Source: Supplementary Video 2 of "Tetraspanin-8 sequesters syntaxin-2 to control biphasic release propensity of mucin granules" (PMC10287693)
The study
The authors use HT29-N2 cells, a human cancer-derived, mucin-secreting line, differentiated in culture, to test whether tetraspanin-8 (gene TSPAN8), a membrane protein, has a role in mucin secretion.

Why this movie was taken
It compares live wild-type (WT, top panel) and TSPAN8 knockout (KO, bottom panel) cells before and after ATP, an external agonist used to stimulate mucin secretion (final 100 µM). The mucin MUC5AC is tagged with GFP at its own gene; the bright spots are mucin granules. Colour codes GFP intensity through a look-up table, and the granules are deliberately shown saturated so that fainter signal outside the cells can be seen. Spinning disk confocal; each frame is a lateral (side-view) maximal projection of a z-stack. The printed clock runs from -05:00 to 28:00 (min:s), with ATP added at time 0 and marked by a red "ATP" label. The video legend gives one stack every 20 s; the methods give every 30 s after ATP. Scale bar 30 µm.

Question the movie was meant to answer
What happens to the mucin granules, and to mucin signal outside the cells, before and after ATP, and does this differ between WT and TSPAN8 KO cells?

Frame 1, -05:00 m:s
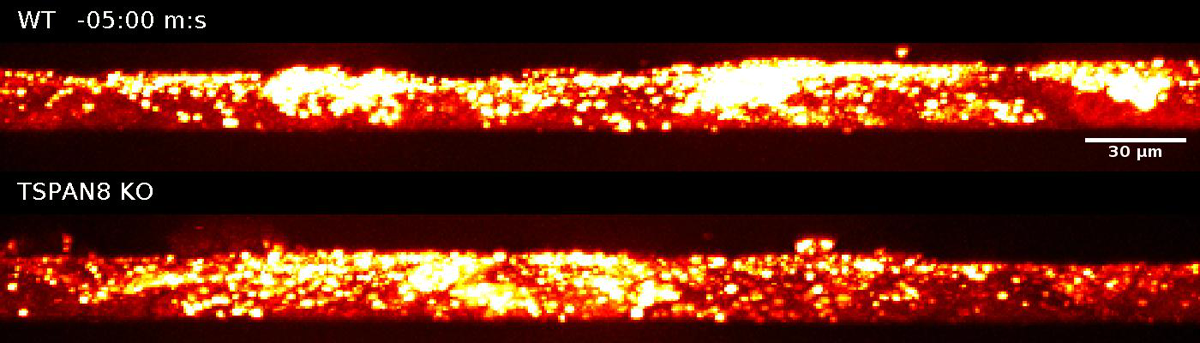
Both cultures are at rest but heavily loaded with mucin, five minutes before ATP. The differentiated HT29-N2 cells form a layer roughly 17-18 µm thick, seen edge-on, and MUC5AC-GFP marks many granules through its depth. From other work, goblet-like cells pack mucin polymers into acidic, calcium-rich granules, and a few fuse as baseline secretion (PMC6167051). Extracellular ATP typically acts through P2Y receptors to raise cytosolic calcium, which triggers SNARE-driven fusion; the released mucin then hydrates and swells (PMC3667631). The experiment asks whether losing TSPAN8, a membrane-organising tetraspanin, changes how readily granules fuse.

WT cells hold dense granule clusters, several against the upper, presumably apical, edge, between cells with sparser granules. KO cells also make and store MUC5AC, so TSPAN8 is not required to build granules. Their stores vary from cell to cell too, and the sparse KO cells show individual granules. Because granules are saturated, stored amounts cannot be compared reliably.

The space above WT is mostly dark. A faint haze already lies over part of the KO layer, and a few bright bodies sit above the KO surface and one above WT; they could be earlier secreted mucin, protruding cells or shed material. One frame cannot reveal a secretion rate.

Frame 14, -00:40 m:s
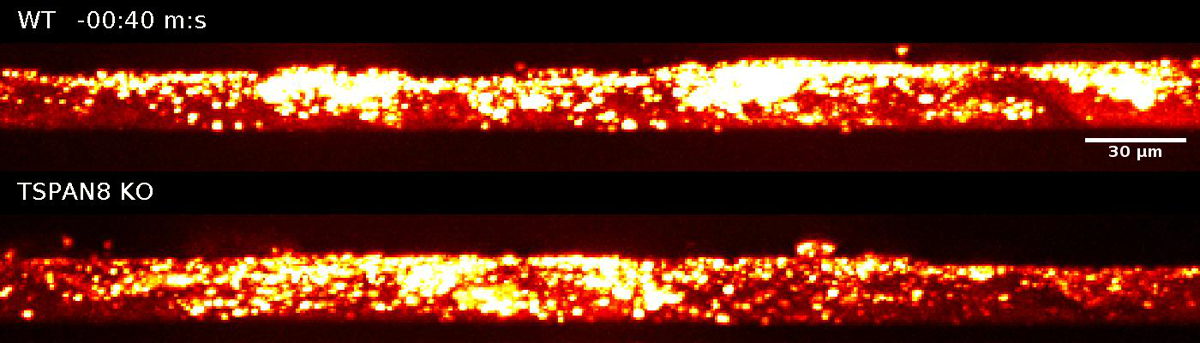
Both cultures stay in resting storage for more than four minutes, with no obvious wave of granule loss before ATP. WT cells keep their large apical granule clusters, and KO cells keep granules throughout the layer, so spontaneous secretion is too slow to empty either store visibly. Occasional fusions could still be missed, because saturation and the projection hide single granules in crowded cells.

The granules are not frozen. Near the base of one WT cell, a joined pair separates into distinct granules over about three minutes while neighbours shift only slightly, probably through slow cytoskeletal transport or crowding rather than release. KO granules also rearrange modestly.

Outside, the faint haze over part of the KO layer thins instead of building up, shrinking to roughly half its earlier extent while the bright granules beneath keep their size. It is probably earlier secreted mucin dispersing, since bleaching should dim the granules too. The brighter bodies above the KO surface largely stay in place, which suggests they are attached to cells or held in mucus.

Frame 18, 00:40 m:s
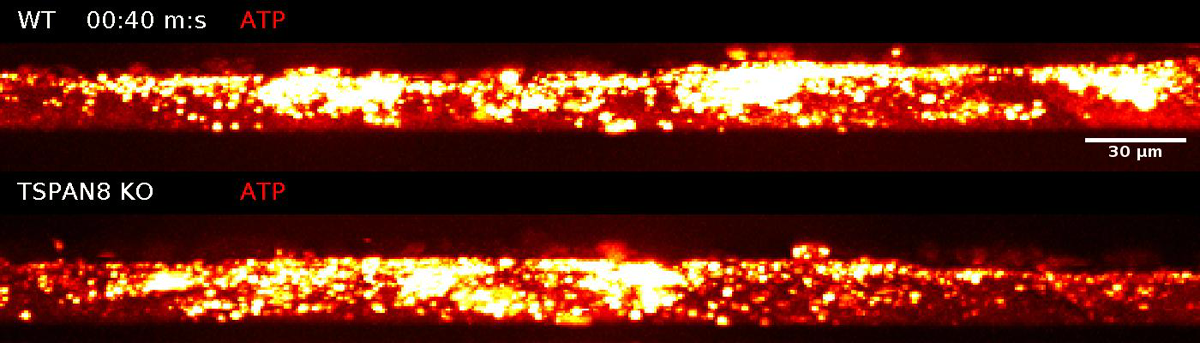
ATP has switched both cultures from storage to stimulated secretion within 40 seconds. Granules still look unchanged at the time of addition. By 20 seconds, small puffs of MUC5AC appear above one large WT granule cluster, and by 40 seconds about a third of each surface carries haze or puffs, including a KO plume above a granule-rich region and a faint cloud over its sparse end. KO cells therefore still sense ATP and release mucin. The one-frame lead in WT is too small to call a difference, given uneven stores and mixing of ATP.

Inside the KO layer, two groups of granules abruptly brighten and merge, one into a compact body roughly 15 µm long that was only scattered granules 20 seconds earlier. WT cells do this on a smaller scale, with a few swollen spots near the surface and one broad patch near the base. Granules probably fuse with one another, or release into enclosed pockets, where mucin swells and the acidic lumen neutralises; GFP brightens two to three times on neutralisation (PMC4474633). Overlap in projection could contribute.

The delay fits P2Y signalling and a calcium rise, although calcium is not imaged here. Most granules remain stored, so release has only begun.

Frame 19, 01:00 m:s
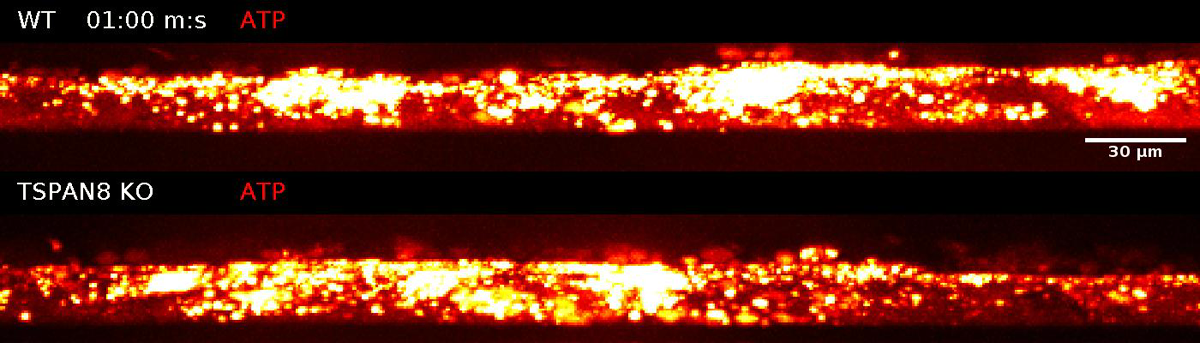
The two cultures begin to diverge: secretion spreads along the TSPAN8 KO layer, where external MUC5AC now covers about 46% of the surface against 33% twenty seconds ago, while WT stays near 31%. In the sparse KO region, a diffuse cloud roughly 10 µm wide has appeared over a surface that was nearly clear, with smaller, brighter puffs on either side. The cloud is wider and dimmer than a stored granule, as expected if released mucin takes up water and expands, though several granules may contribute. Blebbing cells are a less likely alternative.

Over WT, the puffs above the large cluster look fainter and more diffuse, probably because the mucin is spreading. WT cells now show about 14% less brightly filled granule area than at rest, as expected if some granules have emptied. KO bright area instead grows by about a quarter, because the merged bodies inside the layer enlarge and another forms, so it cannot report how much KO cells have lost.

Both layers also flatten by about 1 µm as release begins, perhaps through loss of granule volume or cell contraction. The older bright bodies on the KO surface barely change, so they are probably not fresh secretion. Most granules remain.

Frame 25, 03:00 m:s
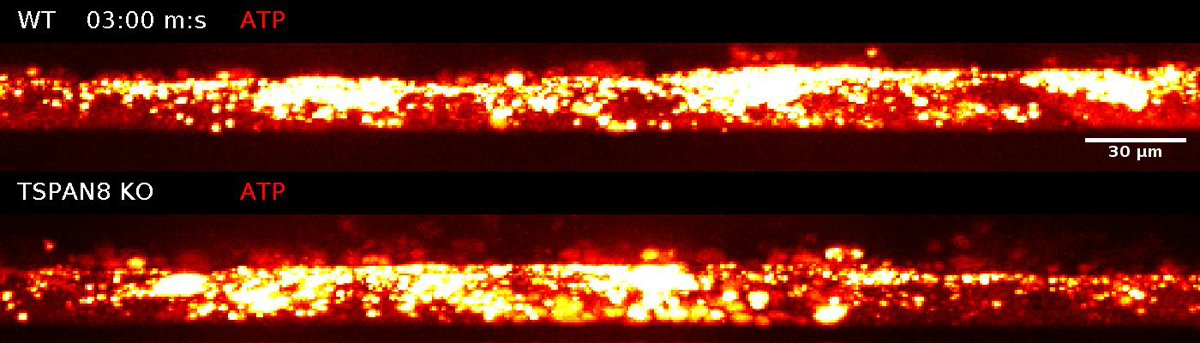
WT release has levelled off, but TSPAN8 KO cells keep secreting, and the difference outside the cells is now plain. KO haze along the surface has risen steadily from one to three minutes and covers nearly 60% of it, about twice WT, where modest low puffs form between clusters while older ones fade. Faint wisps lie well above the KO layer, so some mucin is probably detaching. The earlier broad cloud dims but stays near the cells, as a hydrated gel might. One field per genotype cannot tie the gap to TSPAN8 loss.

Inside the KO layer, the bodies formed in the first minute persist, and new ones join them. Near the base of the sparse region, a bright body appears at two minutes and reaches roughly 9 µm, far larger than a single granule, and a nearby granule abruptly enlarges by three minutes. Brightly filled area in KO is now about half as much again as at rest. Granules probably fuse with one another, or release into deep pockets between cells, where mucin swells and neutralised GFP brightens. Compound fusion occurs in colonic goblet cells under strong stimulation (PMC12866826), but here it is a guess; movement or overlap in projection could contribute.

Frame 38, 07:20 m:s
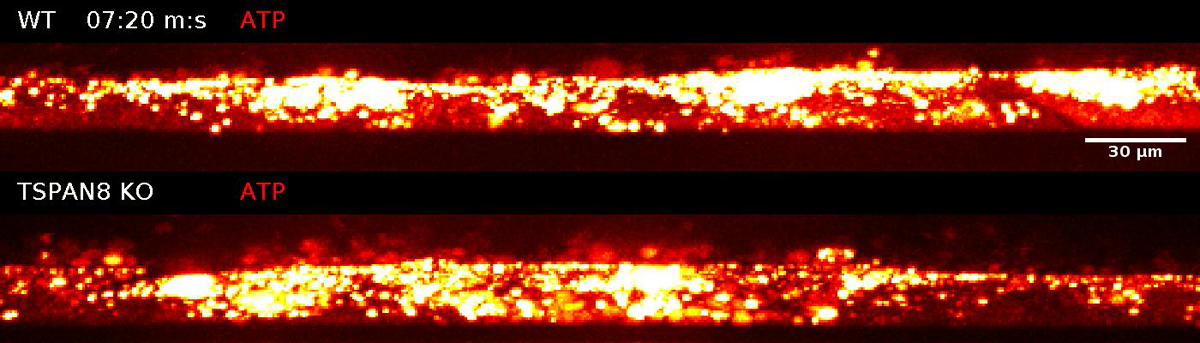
ATP-driven release has passed its peak in both cultures, and most granules remain stored. Probably the readily fused pool is spent or the calcium signal has declined through receptor desensitisation, but neither is measured here. WT cells add little new external mucin, and the puffs over the large cluster linger faintly. Their brightly filled area, which dipped after ATP, is back near its resting level, perhaps as granules repack.

TSPAN8 KO cells keep a more extensive MUC5AC haze. It peaks around four minutes and has fallen only about a tenth since, and it still thickens above the left-hand cells while their underlying granules largely persist. Faint fragments appear well above the layer and change position between frames, which fits loosely attached mucin detaching.

Inside the KO layer, the merged bodies have different fates. The large one formed in the first minute stays compact and bright, as a fused or enclosed store might. The later basal body in the sparse region shrinks and dims over about four minutes, and the enlarged granule nearby fades too, which fits mucin draining from a pocket between cells, though movement could contribute.

One small bright KO body sinks about 3 µm toward the surface, so not all the older bodies are firmly anchored.

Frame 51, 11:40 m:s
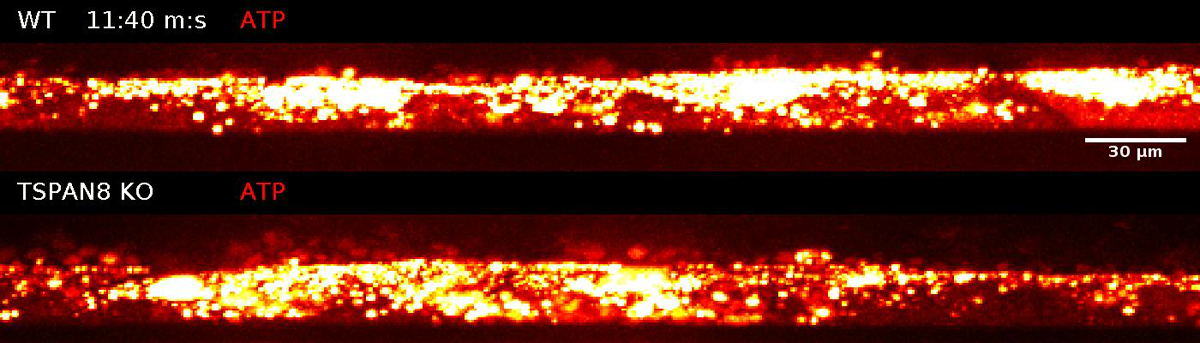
Both cultures now lose external mucin faster than they replace it, while most stored MUC5AC stays. KO haze has dimmed by about a quarter since 07:20 but still lies over nearly half the surface; WT haze now covers under a fifth. The wisps higher above KO fade too, as expected if mucin disperses once release has slowed.

Inside the KO layer, the merged bodies continue to part ways. The dense mid-layer cluster that brightened after ATP thins gradually into separate granules, which brings it back toward its resting brightness rather than below it. Swollen mucin is therefore probably dispersing or being recompacted there, and net loss of stored granules is not shown. The large compact body to its left stays bright and almost still, so uniform bleaching or focus drift is an unlikely explanation.

The basal body in the sparse KO region does not simply empty: it fades between 08:20 and 09:40, then brightens again by 11:40. Refilling of a pocket, or granules moving in and out of line, could cause this.

WT cells keep their apical clusters, and the diffuse signal beneath them weakens slightly. The bright KO surface bodies remain.

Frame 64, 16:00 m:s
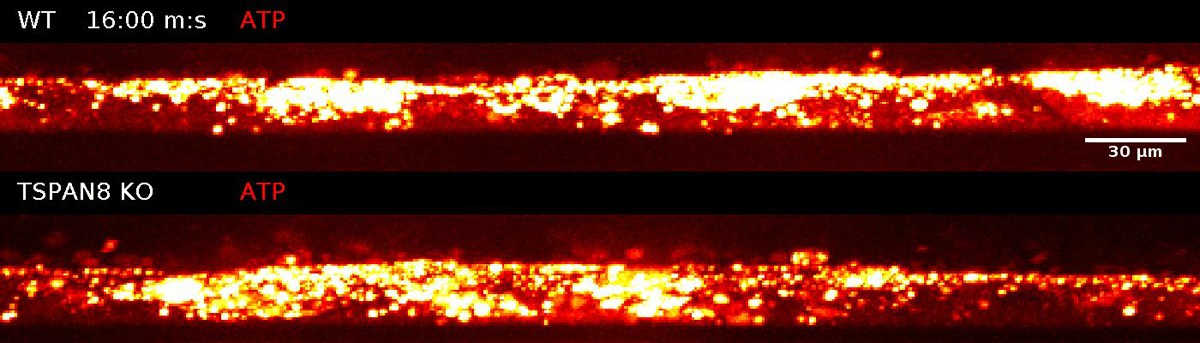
Slow secretion has given way to clearing and dispersal of mucin outside both cultures. The haze now lies over about a third of the TSPAN8 KO surface and a tenth of WT. At the sparse left end of KO, a bright surface puff dims within about 80 seconds while the granules beneath it persist, as expected if secreted mucin spreads or detaches without much replacement. Compact fragments pass through the fluid above from about 13:40. By 15:20 several lie high over the KO layer, and 20 seconds later one is closer to the cells, about 7 µm lower and 18 µm sideways if it is the same one; it then nearly stops. They are probably loose mucin or cell debris carried by fluid, rather than fresh fusions, and the one that slows may be caught in surface mucus.

WT cells add little outside and keep their apical stores. A granule hanging beneath the largest cluster is drawn up about 2 µm between 14:20 and 15:00 and joins it, which fits slow transport toward the apical reserve, though cell movement could do this. The diffuse MUC5AC signal deeper in WT cells stays nearly steady or weakens, so there is no sign of refilling.

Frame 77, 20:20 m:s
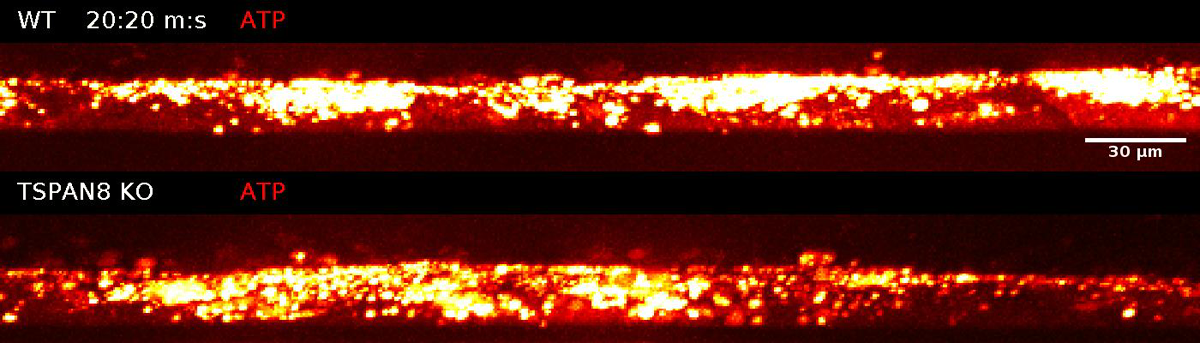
Both cultures stay in the slow late phase, with no second wave of secretion, although ATP was added and not visibly removed. Receptor desensitisation or an exhausted readily fused pool remain likely reasons, but neither is measured.

A few TSPAN8 KO cells may still release mucin: at the left surface one small puff appears at about 18:00 and another at 19:20, and both persist. Overall the KO haze keeps thinning, to about a fifth of the surface. WT cells keep their dense apical stores, and their granules only shift locally.

The KO cells also dim, but not in a way that secretion explains. At the sparse right end the apical row and diffuse signal lose about a quarter of their brightness, and the old body on the surface nearby loses the same, while the left-hand cells lose only a few per cent. Because stored and external mucin fade together, a change in focus or light collection is likelier than emptying granules.

Fluid above the sparse KO end clears except for a compact fragment about 15 µm up at 18:20, which drifts some 30 µm in 20 seconds and is gone by 19:00. Similar fragments pass over WT at 16:40 and 17:20, so drifting material is not specific to KO.

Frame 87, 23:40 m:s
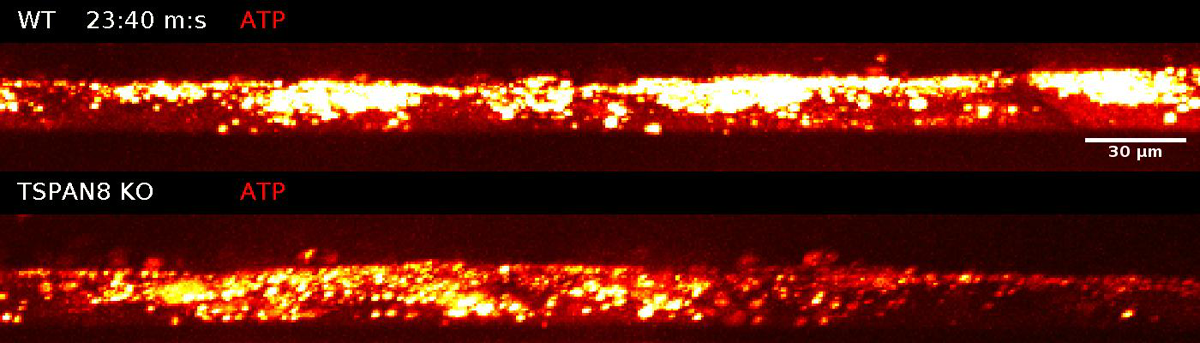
The TSPAN8 KO cells show one late local event within a broad loss of MUC5AC-GFP signal. A rounded body about 7 µm wide appears on their surface between 20:20 and 20:40, then stays put and dims. A late fusion whose mucin swells and disperses would fit, although a drifting fragment could have settled there.

The KO apical granule row at the sparse end fades progressively, but deeper granules and the older surface bodies fade with it, many without moving. The whole layer is affected, mildly at the left and most strongly at the sparse end. Secretion should not dim intracellular stores and external material together in such a graded way, and the fluid above does not dim at all, so a change in focus or light collection along the sample is the likeliest cause. Some secretion may continue beneath it, but brightness can no longer report how much KO cells have released.

WT cells keep dense, nearly stationary stores, with no new secretion wave. Saturation could hide similar dimming there, so this contrast alone does not show that KO cells release more.

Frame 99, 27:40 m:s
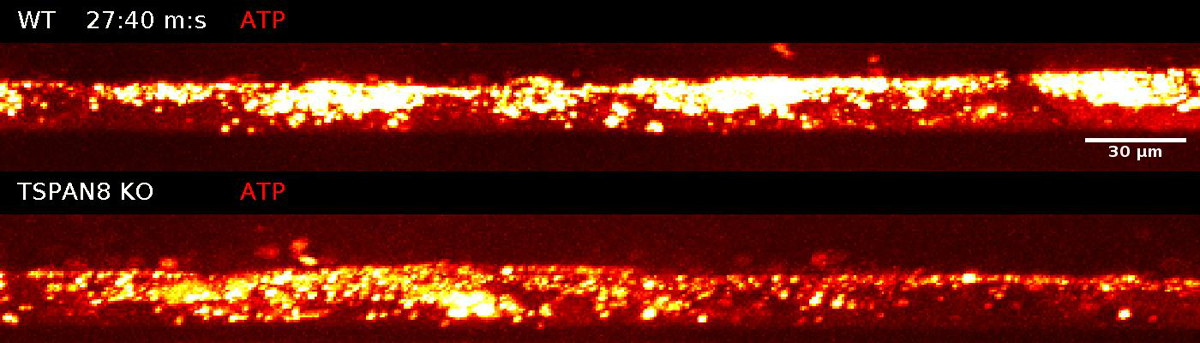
The cells stay in slow, late secretion, with MUC5AC stores largely retained in WT nearly 28 minutes after ATP. In the sparse TSPAN8 KO region, the apical granule row dims further until about 25:00, then nearly doubles in brightness by 27:40. Granules elsewhere and the fluid background brighten with it, so changing focus or light collection explains this better than rapid mucin refilling. Bleached GFP would not normally recover, so the preceding KO fading was probably largely optical too. The haze near the KO cells does not grow relative to the brighter fluid, so this is not a new release of mucin.

On the left KO surface, a rounded body that had been sitting there lifts and enlarges at 25:40, and a second appears beside it at 26:00; both persist about 6 µm above the cells. They could be late-secreted, swelling mucin or captured fragments. A bright fragment that drifts in overhead by 27:00 reaches the far side of the pair at 27:20 and lies between one body and the cells at 27:40, which suggests that mucus here catches loose material. Fragments drift above WT too, while its clusters barely move. The early ATP response therefore remains the strongest evidence of stimulated release in both cultures.

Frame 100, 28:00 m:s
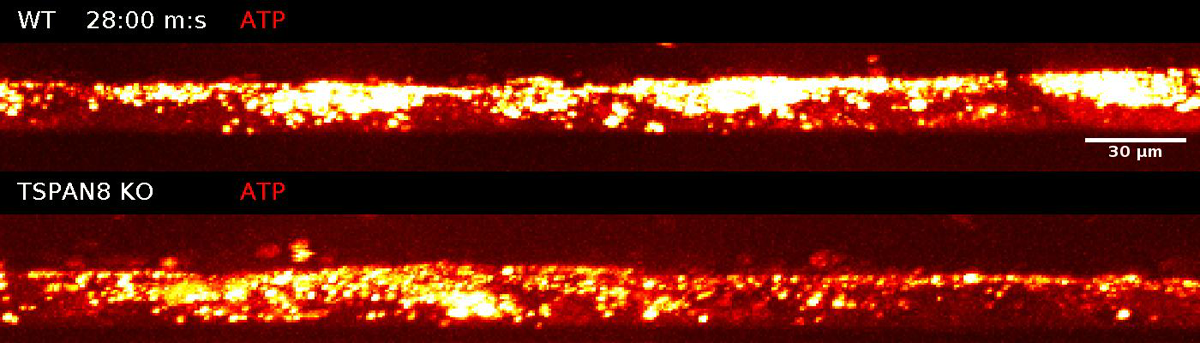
Both cultures end the recording in the slow late phase, with no new secretion visible over these 20 seconds. WT granules, including the small basal ones, hold their positions while the fluid above moves. A fragment about 10 µm over the large WT cluster is replaced by a smaller patch some 35 µm away, at the top edge of the imaged volume. If it is the same piece, it travels at nearly 2 µm/s, which fits loose mucin or debris carried by flow rather than granule fusion. TSPAN8 KO cells keep their surface bodies almost in place, and the bright fragment that drifted in now rests against one of them, so these are probably held by cells or mucus gel.

Overall, ATP triggers MUC5AC release without TSPAN8, and most granules outlast the burst in WT; KO stores are harder to judge because the image dimmed late. The wider and longer-lasting early haze over KO could mean TSPAN8 normally restrains granule fusion, perhaps by organising SNARE proteins. However, one field per genotype, unequal stores and saturation leave that a hypothesis here.

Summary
Differentiated HT29-N2 cells store MUC5AC in granules and release it by regulated fusion. From other work, ATP acts through P2Y receptors and calcium, and released mucin hydrates and expands (PMC3667631); receptor and calcium signals are not imaged here. From -05:00 to 00:00, both cultures hold large stores and show no wave of release. By 00:20-00:40, puffs of MUC5AC appear over about a third of each surface. WT release then levels off, and its brightly filled granule area dips about 15% before recovering by 07:20. TSPAN8 KO haze keeps growing to about 4 minutes, reaching nearly 60% of the surface against about 30% in WT, then declines slowly. Inside the KO layer, granule groups brighten and merge into large bodies from 00:40. Both layers flatten by about 1 µm as release starts. Loose fragments later drift above both. After about 16:00 the KO image dims, most at one end, then rebrightens after 25:00; stored and external mucin change together, so this is largely optical. In the study's unstimulated control field, brightness falls only about 3% over the same 33 minutes, which argues against bleaching.

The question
The movie answers partly. Before ATP, granules mostly stay stored in both genotypes, with little external mucin, although KO cells already have some surface material and a thinning haze. After ATP, both release MUC5AC within 40 seconds, so TSPAN8 is not required for the response. KO cells differ by releasing for longer (00:40 to about 04:00, against under a minute for most WT release) and by covering about twice as much surface from 03:00 to 11:40. This fits TSPAN8 restraining stimulated secretion. It does not prove it: there is one field per genotype, stores differ, and fusion is inferred, not resolved. Saturated granules, the KO bodies that brighten after ATP and the late dimming mean that KO granule loss cannot be measured here.

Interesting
1. KO granules merge into bright bodies inside the layer from 00:40, one about 15 µm long that lasts past 16:00, and another near the base that appears at 2 minutes, then dims and flickers. WT shows only small versions, and the top-view movie of the same comparison shows large bodies in KO and none in WT. Granules may fuse with one another, or mucin may fill pockets between cells. Confidence that this happens is high, in the cause low. An extracellular dye with a membrane marker would distinguish these in both genotypes.

2. Both layers thin after ATP, by about 1 µm in the first minute and 1.5 µm by 11:40. Lost granule volume or cell contraction could cause this. Confidence is moderate, because edges are judged from granule brightness. A membrane marker, with and without ATP, would test it.

3. Rounded bodies stay on the KO surface while fragments drift; two lift or appear at 25:40-26:00, and a drifting fragment lodges against one by 28:00. Mucus gel may tether secreted mucin or debris. Confidence in retention is moderate, in identity low. Antibody staining without permeabilisation, a dead-cell dye and controlled flow would test it.

